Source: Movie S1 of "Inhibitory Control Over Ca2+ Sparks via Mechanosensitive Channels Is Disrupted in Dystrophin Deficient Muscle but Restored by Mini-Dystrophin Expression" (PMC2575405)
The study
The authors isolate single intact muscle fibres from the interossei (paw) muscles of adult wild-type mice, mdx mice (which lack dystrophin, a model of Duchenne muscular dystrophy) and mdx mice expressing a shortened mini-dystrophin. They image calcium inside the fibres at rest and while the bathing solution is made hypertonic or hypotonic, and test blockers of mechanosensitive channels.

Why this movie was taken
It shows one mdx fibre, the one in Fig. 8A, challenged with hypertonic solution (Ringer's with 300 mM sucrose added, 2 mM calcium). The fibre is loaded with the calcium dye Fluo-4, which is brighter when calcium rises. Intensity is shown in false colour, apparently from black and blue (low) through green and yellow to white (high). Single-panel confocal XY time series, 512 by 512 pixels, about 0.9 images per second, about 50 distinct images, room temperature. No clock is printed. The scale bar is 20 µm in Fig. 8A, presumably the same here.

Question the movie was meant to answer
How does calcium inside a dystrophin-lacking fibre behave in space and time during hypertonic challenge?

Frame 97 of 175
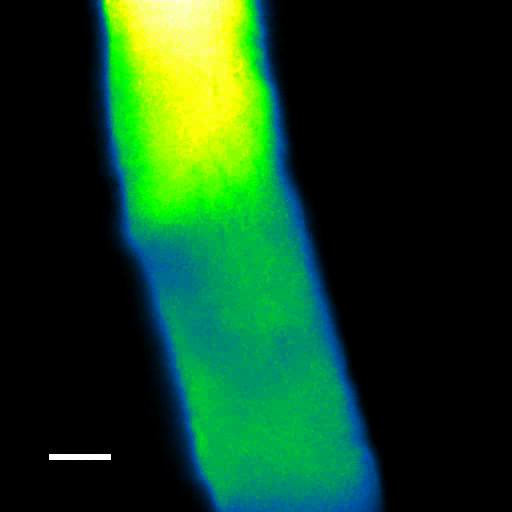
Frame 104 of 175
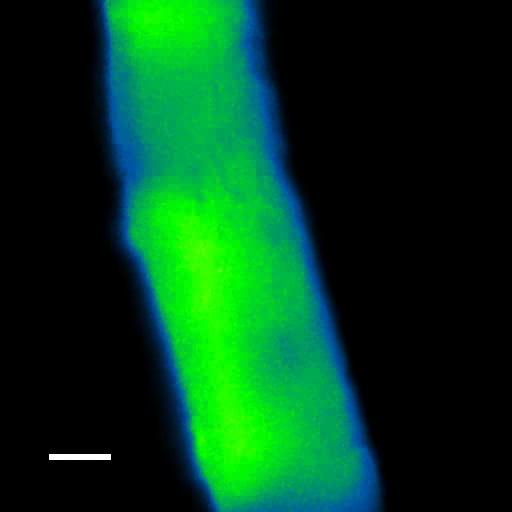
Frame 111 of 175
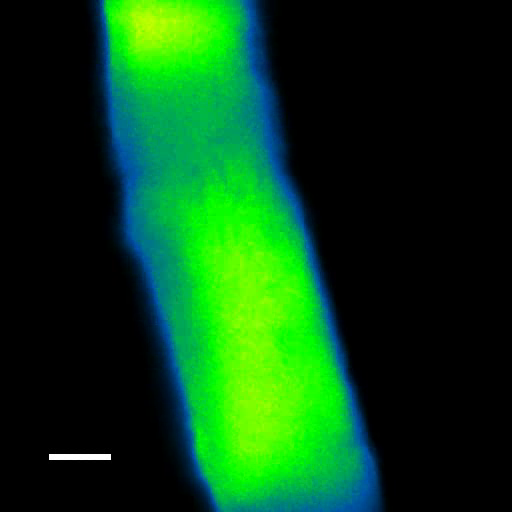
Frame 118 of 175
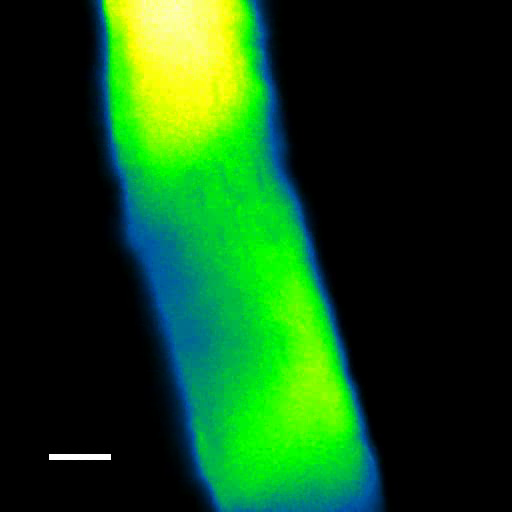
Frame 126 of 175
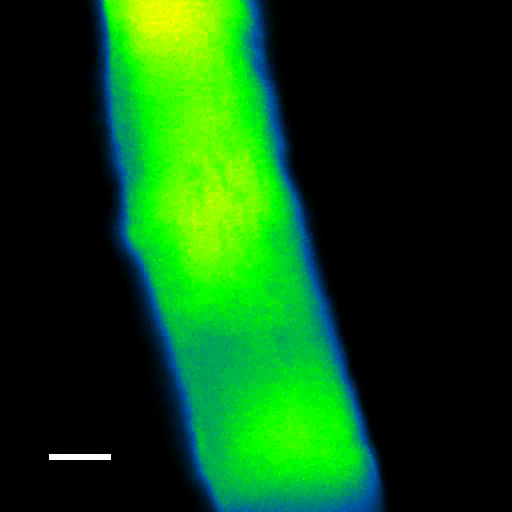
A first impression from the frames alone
Each large far release ignites when the focus pulse reaches the same short stretch near the kink. Seen: at 103, 126 and 157, just before the far flank rises, the pulse's peak lies at nearly the same place, near the kink, and only slightly farther on each time. Inference: this challenges my summary's reading of a free far oscillator. The far stretch may be an excitable region triggered by the pulse, with the lengthening delay being the pulse's travel time plus a rising threshold. Against simple triggering, the second and third pulses passed this place (44, 74) without full far ignition, so readiness of the far SR must also matter.

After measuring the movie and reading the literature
Far calcium release is not tied to kink
In this one dystrophin-lacking fibre, two of three large far calcium releases are the wave from the near end simply running on, the third rises almost at once along the far edge, and the pulse sits at the kink just the same in two pulses that never fully ignite the far part.

What could not be tested comes first: no second movie exists, one confocal plane was sampled about once a second, and nobody silenced the focus. Cause and mechanism are therefore untested, and everything below concerns one fibre, six core pulses and three large far releases.

The first reader proposed that the far stretch ignites each time the pulse from the near end reaches one place near the kink. The movie has 50 distinct images. I turned false colour into a calcium index, straightened the fibre and timed the rise along it.

The coincidence is real but not specific. In 3 of 3 large releases the pulse maximum is at y = 187 to 211 px, by the kink. In 2 of 2 pulses that did not fully ignite the far stretch it is at y = 203. In the first large release the far left edge is half risen at image 29.3, before the image said to precede it. At far onset the mid-fibre front was at y = 220, 310 and 300 in the three large releases.

In 2 of 3 large releases (cycles 5, 6) the wave runs on from kink to far end in order, at 20, 50 and 80% thresholds, at about 26 and 22 µm/s, within the authors' 15-35 µm/s. There the delay is mostly travel time, so the reader is right that the far stretch is not simply free. In the third (cycle 4) the left edge beyond the kink rises nearly at once; order is lost there, although mid-fibre and right edge remain sequential.

Several measurements go against a simple running wave. Pulse 1 gave no discrete far rise. The incomplete pulses 2 and 3 were larger at the kink (85, 88) than the successful ones (38, 40, 28), and the far rise does not grow steadily from cycle 4 to 6. The reader's point that far readiness must matter thus stands as an inference. In cycle 3 the left rim beyond the kink leads the kink at every threshold, while the opposite edge is flat; in cycle 2 it leads only at 10%, over a creeping baseline; in cycles 4-6 it lags. A second site or a path outside the plane could do this.

The paper already reports repetitive waves from distinct areas near fibre ends and suggests store overload; Fig. 8 omits the rim and large far releases, and Figs 2 and 10 show no waves. Failing versus spreading waves are known from models. What is left as new is one fibre's cycle-by-cycle timing, so I score it low.

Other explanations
1) Point trigger at the kink: pulse maximum there in 3 of 3 releases, but also in 2 of 2 incomplete pulses; far-onset front position varies by about 90 px among the three; cycle 3 rim leads. 0.05. 2) A second site on the left rim or far left flank, later captured by the pulse: for, separate rim spot in images 18-20 (cycle 3, all thresholds), a weaker one in images 9-11 (cycle 2), near-simultaneous far rise in cycle 4; against, the rim lags the kink in cycles 4-6 and cycles 5-6 are sequential. 0.25. 3) The same wave reaching the rim outside the focal plane: would look the same as 2; untestable in one plane; shares the remaining probability for cycles 3-4. 4) Free far oscillator: far intervals 7.5-8.7 images against core 7.4-8.5; far peak correlation 0.56 at lag 4 reflects only the shared period; not excluded with five beats, but cycles 5-6 are continuous with the pulse. 0.1. 5) Artefact: the fibre edge moves several px per cycle (threshold-based), baseline creeps up before cycle 2 (L y 280-320 quiet differences up to 4.1), which weakens the cycle 2 rim lead; for cycle 3 the opposite edge is flat. 0.03 for the far releases themselves.

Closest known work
Nearest, opened in passages: PMC2575405 (source): same fibre, end-initiated repetitive waves and speed; left as new is only the cycle-by-cycle timing of the far stretch in one fibre. PMC4300085 (opened in passages): model of abortive versus propagating Ca2+ waves; same kind of fail/succeed switch, IP3 receptors, not muscle. PMC5350183 (opened in passages): Ca2+ injection in rat muscle fibres, discusses store-overload release and propagation; no osmotic stress or repeating focus. PMC6062622 (opened in passages): waves synchronise between heart cells over minutes; multicellular. PMC3656860 (opened in passages): cardiac wave nucleation theory. PMC5852542 (opened, no matching passage). PMC4192700 (Cully 2014): not in the open collection, not read.

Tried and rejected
Pulse maximum as trigger marker: rejected, same place in pulses 2 and 3. My own first claims that the rim leads in cycles 2-4, that far and core are one-to-one in every pulse, and that each pulse reaches further: narrowed after a check (rim lead clear only in cycle 3, pulse 1 has no discrete far rise, far rise does not grow from cycle 4 to 6). Pulse size as the deciding factor: rejected, incomplete pulses were larger at the kink. Lag correlation as proof of driving: not used. Scripts in checks stopped on an axis error; a check is the working version. Searches for frog hypertonic waves and human RYR1 fibre waves found nothing closer.

